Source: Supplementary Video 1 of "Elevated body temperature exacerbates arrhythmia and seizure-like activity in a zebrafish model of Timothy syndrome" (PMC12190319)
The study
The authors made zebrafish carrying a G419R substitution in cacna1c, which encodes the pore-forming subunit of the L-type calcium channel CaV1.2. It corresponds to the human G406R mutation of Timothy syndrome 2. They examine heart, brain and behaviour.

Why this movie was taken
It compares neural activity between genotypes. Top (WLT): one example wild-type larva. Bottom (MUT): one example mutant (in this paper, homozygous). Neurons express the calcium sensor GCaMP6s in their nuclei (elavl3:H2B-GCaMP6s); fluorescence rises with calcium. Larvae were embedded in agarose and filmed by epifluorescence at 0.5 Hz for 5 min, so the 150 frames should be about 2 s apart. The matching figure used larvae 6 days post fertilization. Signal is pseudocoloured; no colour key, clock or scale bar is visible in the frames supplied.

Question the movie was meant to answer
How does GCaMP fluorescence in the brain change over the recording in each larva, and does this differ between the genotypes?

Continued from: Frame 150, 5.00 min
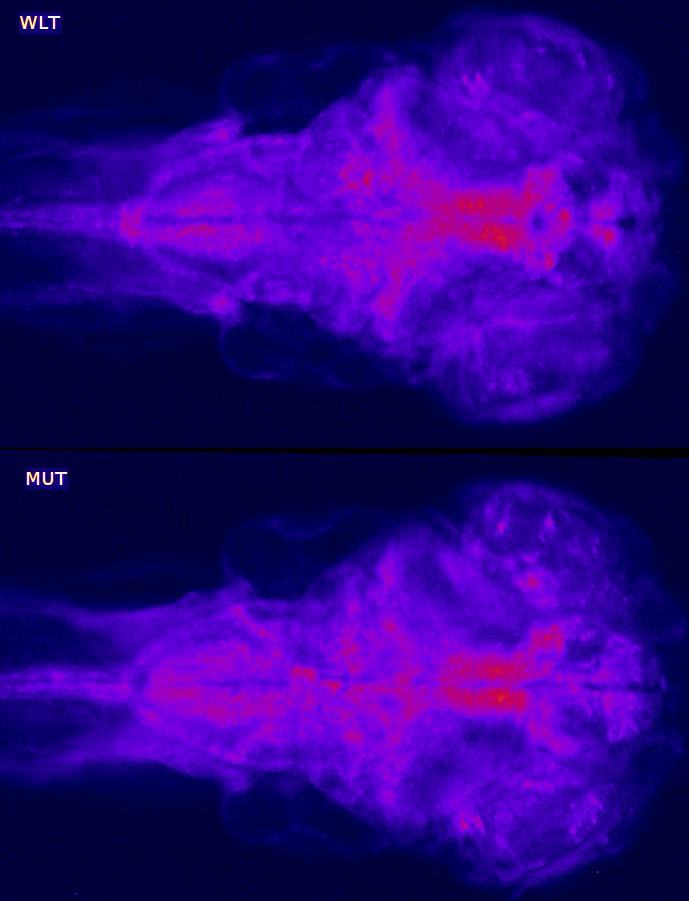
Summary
Neuronal firing opens voltage-gated calcium channels, including CaV1.2, and H2B-GCaMP6s reports the calcium that reaches the nucleus, smoothed over seconds. In the mutant, a brain-wide burst begins at about 0.37 min, raising hindbrain signal by about 40% on both sides and recruiting the spinal cord, an off-midline group near the cerebellar region and the forebrain. It subsides within seconds. Weaker broad rises follow near 1.01, 1.41, 1.64, 1.95, 2.58, 3.05 and 4.30 min, with the forebrain sustaining or following them. The mutant's eyes move at the start of each, so the bursts probably accompany movement attempts.

The wild-type brain also fires together, but less. At 0.91 min its spinal cord, hindbrain, cerebellar region and midline rise for a few seconds. Smaller events weighted to one side near the cerebellar region, with faint spinal recruitment, follow at 2.42, 3.42 and 4.90 min. Its eyes show no clear movement. Populations in the mutant thus appear more readily or more strongly recruited, probably through altered excitability, coupling or motor drive.

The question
The movie answers this partly. Fluorescence in the mutant rises and falls repeatedly across spinal cord, hindbrain, midline and forebrain, while the wild type shows fewer and smaller events. At the largest event, roughly four-fifths of the mutant's brain area rises by more than a tenth, against about a quarter in the wild type. The mutant's frames at 0.40, 1.01, 1.68, 2.58, 3.09 and 4.30 min show this best; the wild-type events are at 0.91, 2.42, 3.42 and 4.90 min. The movie cannot establish a genotype effect from one larva each, and absolute brightness could differ through expression, focus or scaling. Both larvae dim over time in the eyes and ear vesicles too, so baseline decline is not simply falling activity. Delayed CaV1.2 inactivation is not shown.

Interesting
1. The mutant's broad rises coincide with eye movements. The bursts could drive movement, or feedback from movement could add to them. I am confident of the coincidence, not of its direction. Recording eyes and tail at high speed during faster imaging, and repeating it in paralysed larvae, would test whether the genotype difference survives without movement.

2. The order of recruitment varies between mutant episodes: the forebrain turns upward slightly before the hindbrain at 0.33 min, they rise together at 1.41 min, and the forebrain lags by several seconds at 2.58 min. This could mean several excitable populations with variable coupling. I am fairly confident of the 2.58 min lag, less so of the cause. Regional ΔF/F and lagged correlations in many larvae would test it.

3. The mutant's forebrain loses more signal over five minutes, about 33–43%, than its eyes or hindbrain columns, about 25–30%. Bleaching probably explains the shared part; the rest may be falling forebrain activity as the network adapts to light or mounting. My confidence in that is moderate. A calcium-insensitive nuclear fluorophore, varied light intensity and dark intervals would separate these.

